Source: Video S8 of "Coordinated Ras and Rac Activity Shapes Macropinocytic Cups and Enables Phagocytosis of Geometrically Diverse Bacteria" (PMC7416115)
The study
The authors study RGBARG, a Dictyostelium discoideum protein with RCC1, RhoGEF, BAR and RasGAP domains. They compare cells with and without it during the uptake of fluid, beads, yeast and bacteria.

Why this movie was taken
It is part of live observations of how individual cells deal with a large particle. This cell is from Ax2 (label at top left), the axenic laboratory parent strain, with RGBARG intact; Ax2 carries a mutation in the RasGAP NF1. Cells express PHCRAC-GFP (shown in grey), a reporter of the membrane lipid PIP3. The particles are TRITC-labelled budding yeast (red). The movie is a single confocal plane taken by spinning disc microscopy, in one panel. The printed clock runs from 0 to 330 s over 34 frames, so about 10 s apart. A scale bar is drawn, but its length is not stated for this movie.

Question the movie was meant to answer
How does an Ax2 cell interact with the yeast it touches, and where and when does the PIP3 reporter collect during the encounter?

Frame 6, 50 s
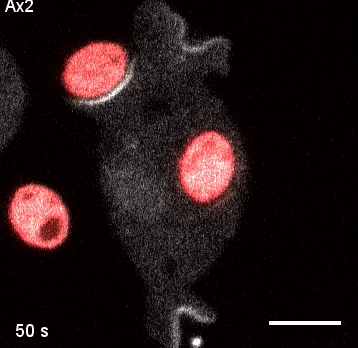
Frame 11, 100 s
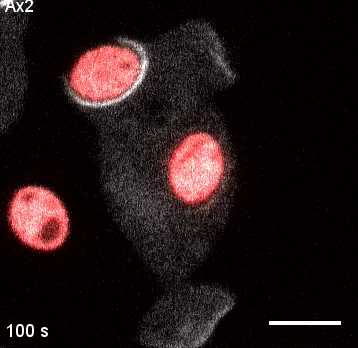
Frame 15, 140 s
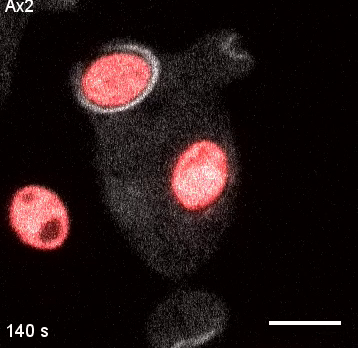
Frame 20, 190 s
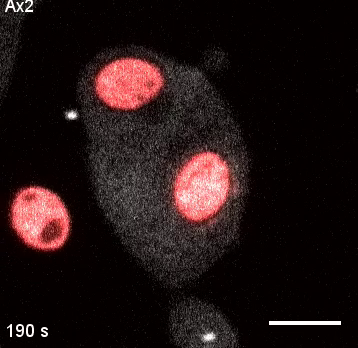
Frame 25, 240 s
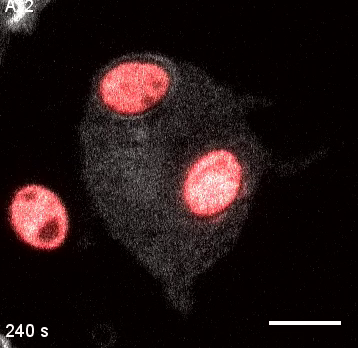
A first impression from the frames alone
Cup lips keep advancing after PIP3 has failed, so wrapping and PIP3 signalling separate. Frames: the PHCRAC-GFP coat peaks at 110-120 s and stops spreading at about two thirds of the outline. It then fades along its whole length, while weakly labelled or unlabelled cytoplasm creeps over both poles and meets by about 180 s. The yeast looks engulfed with no coat, yet it is lost more than two minutes later. Established: PIP3/Ras patches normally fill the cup interior inside an actin rim. Inference: rim extension can run for tens of seconds without a PIP3 domain behind it, perhaps by adhesion, leftover actin or Rac activity. PIP3 may be needed for sealing rather than for wrapping. The alternative is that lips sliding in from above or below the plane only look like advance.

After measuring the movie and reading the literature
Yeast wrapped as PIP3 fades, later lost
In one amoeba the cell's rim covered the last part of a yeast while the lipid signal lining the cup was fading but still present; in this optical slice the yeast looked swallowed, then cover was lost on the same side and the yeast was outside about two minutes later.

What cannot be tested comes first: this is one cell in one optical plane, with no actin marker, no fluid dye and no PI3-kinase inhibition. Sealing and the force behind the rim are therefore inferred. The one other Ax2 failure that can be seen, the stills of Figure 6C, shows a shallow contact fading without late wrapping. The count is 1 of 2.

The first reader saw cup lips advance after PIP3 had failed. I measured cell cover and PIP3 separately around the yeast. By 110 s, near the PIP3 maximum, 285 of 360 degrees were already covered. The remaining 75 degrees filled by about 160 s while PIP3 fell from about 8 to 4 times cytoplasm; it reached background only at 190 s. So the last stretch of cover came during the decline of the signal, not after its loss. One lip was unlabelled from 160 s, the other was not. A rim 15-35 degrees ahead of PIP3 existed before the fade, and the paper's Figure 1 shows PIP3 falling at the lip. Closure itself is uncertain: the thinnest sector never exceeded 0.64 of cytoplasm at 160-180 s.

A second PIP3 ring then appeared at 230-260 s, above the level at a yeast already inside the same cell. Cover was afterwards lost around the azimuth where it had closed, and the yeast was outside at 320 s. This fits a cup that never sealed, though later expulsion and lips sliding in from other planes remain possible. A free neighbouring yeast stayed stable, so bleaching and focus do not explain it.

The one measurable comparison, an RGBARG-null success, kept PIP3 within 0-20 degrees of the lip and at full strength through closure and 40 s beyond. Being a mutant, it cannot show what a successful Ax2 cup does.

The authors already report that Ax2 cells fail 22% of the time with PIP3 dissipating and the yeast escaping, citing this movie. Dictyostelium cups that advance, retract and release yeast are published, as is active Ras fading while actin still rises. Macropinocytic cups close after PIP3 expansion stalls. Macrophages with PI3-kinase inhibited stall at shallow cups, which argues against PIP3-free wrapping in general. Left as new is the detailed order of events in this one cell.

Verdict: observation partly confirmed, separation of wrapping from PIP3 not supported, a new case of a known kind.

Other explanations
1. Out-of-plane lips sliding in (about 40% that it contributes; overlaps with the main explanation). For: one plane; yeast moved (107,74) to (128,83) px and rotated between 110 and 190 s; section shrank about 3%; late lips are broad and dim. Against: both edges advance continuously from the labelled cup. Untested.
2. Sealed phagosome, normal PIP3 loss, later expulsion (about 20%). For: baseline within 30 s of apparent closure; fade like mmc10. Against: cover is lost on the closing side, under 3 min after wrapping; authors score failure. Untested without dye.
3. PIP3-independent wrapping by adhesion or leftover Rac/actin (about 10%). For: lower-left lip at cytoplasmic level from 160 s. Against: PIP3 4.3 x cyt elsewhere in the cup; a 15-35 deg unlabelled lead before the fade; Fig. 6C failure shows no late wrapping.
4. Bleaching, defocus, display artefact (under 3%). Against: free yeast stable, cytoplasm rises after 160 s, second ring appears.

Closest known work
Nearest, opened: PMC3022777 (passages). Same: Dictyostelium with PHcrac-GFP and actin taking up yeast; cups advance, retract, resume; particles released after partial uptake, preceded by actin disassembly; in one complete uptake active Ras is already fading while actin rises at the neck. Differs: hourglass particles stalled at the neck. Left as new: one unbudded-looking yeast almost wholly covered in-plane during measured PIP3 decay, with a weak second ring before escape.
PMC7614961 (passages opened): macropinocytic cups close when PIP3 expansion stalls, by continued lip actin; domain area may shrink just before closure. Differs: fluid cups; evidence for PIP3 accumulation, not loss, 10-40 s before closure.
PMC7616836 (passages opened): stalled-wave review, suggests it may apply to phagocytic cups.
PMC12444860 (passages opened): neutrophil phagosomes re-open and re-close with PI3K reporter pulses, incompletely sealed, bacteria sometimes expelled. Differs: organism, minutes-long timing.
PMC4634337 (passages opened): with PI3K inhibited, macrophage pseudopods arrest in shallow abortive cups on large particles.
PMC4374526 (passages opened): NF1 loss lets cells ingest yeast; reporters mark forming phagosomes.
PMC8355319 (abstract only, a check, not opened): PI3K-mediated sealing of macropinosomes.

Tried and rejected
Bleaching or focus loss: rejected by the free yeast. Fixed two-thirds stop of the coat: threshold dependent. First cover measure in mmc10 was invalid (background passed the threshold); redone with local background subtraction. Frames 1-3 ignored in the main analysis because a ruffle enters the cytoplasm window. Gap position at 190-200 s uninformative. Second-ring contrast tested against the internal yeast: at 220 s (1.15 versus 1.14) and 280-300 s no difference, clear only at 230-260 s, marginal at 270 s (1.21 versus 1.04). Search on reopening after PIP3 loss gave no closer Dictyostelium case.

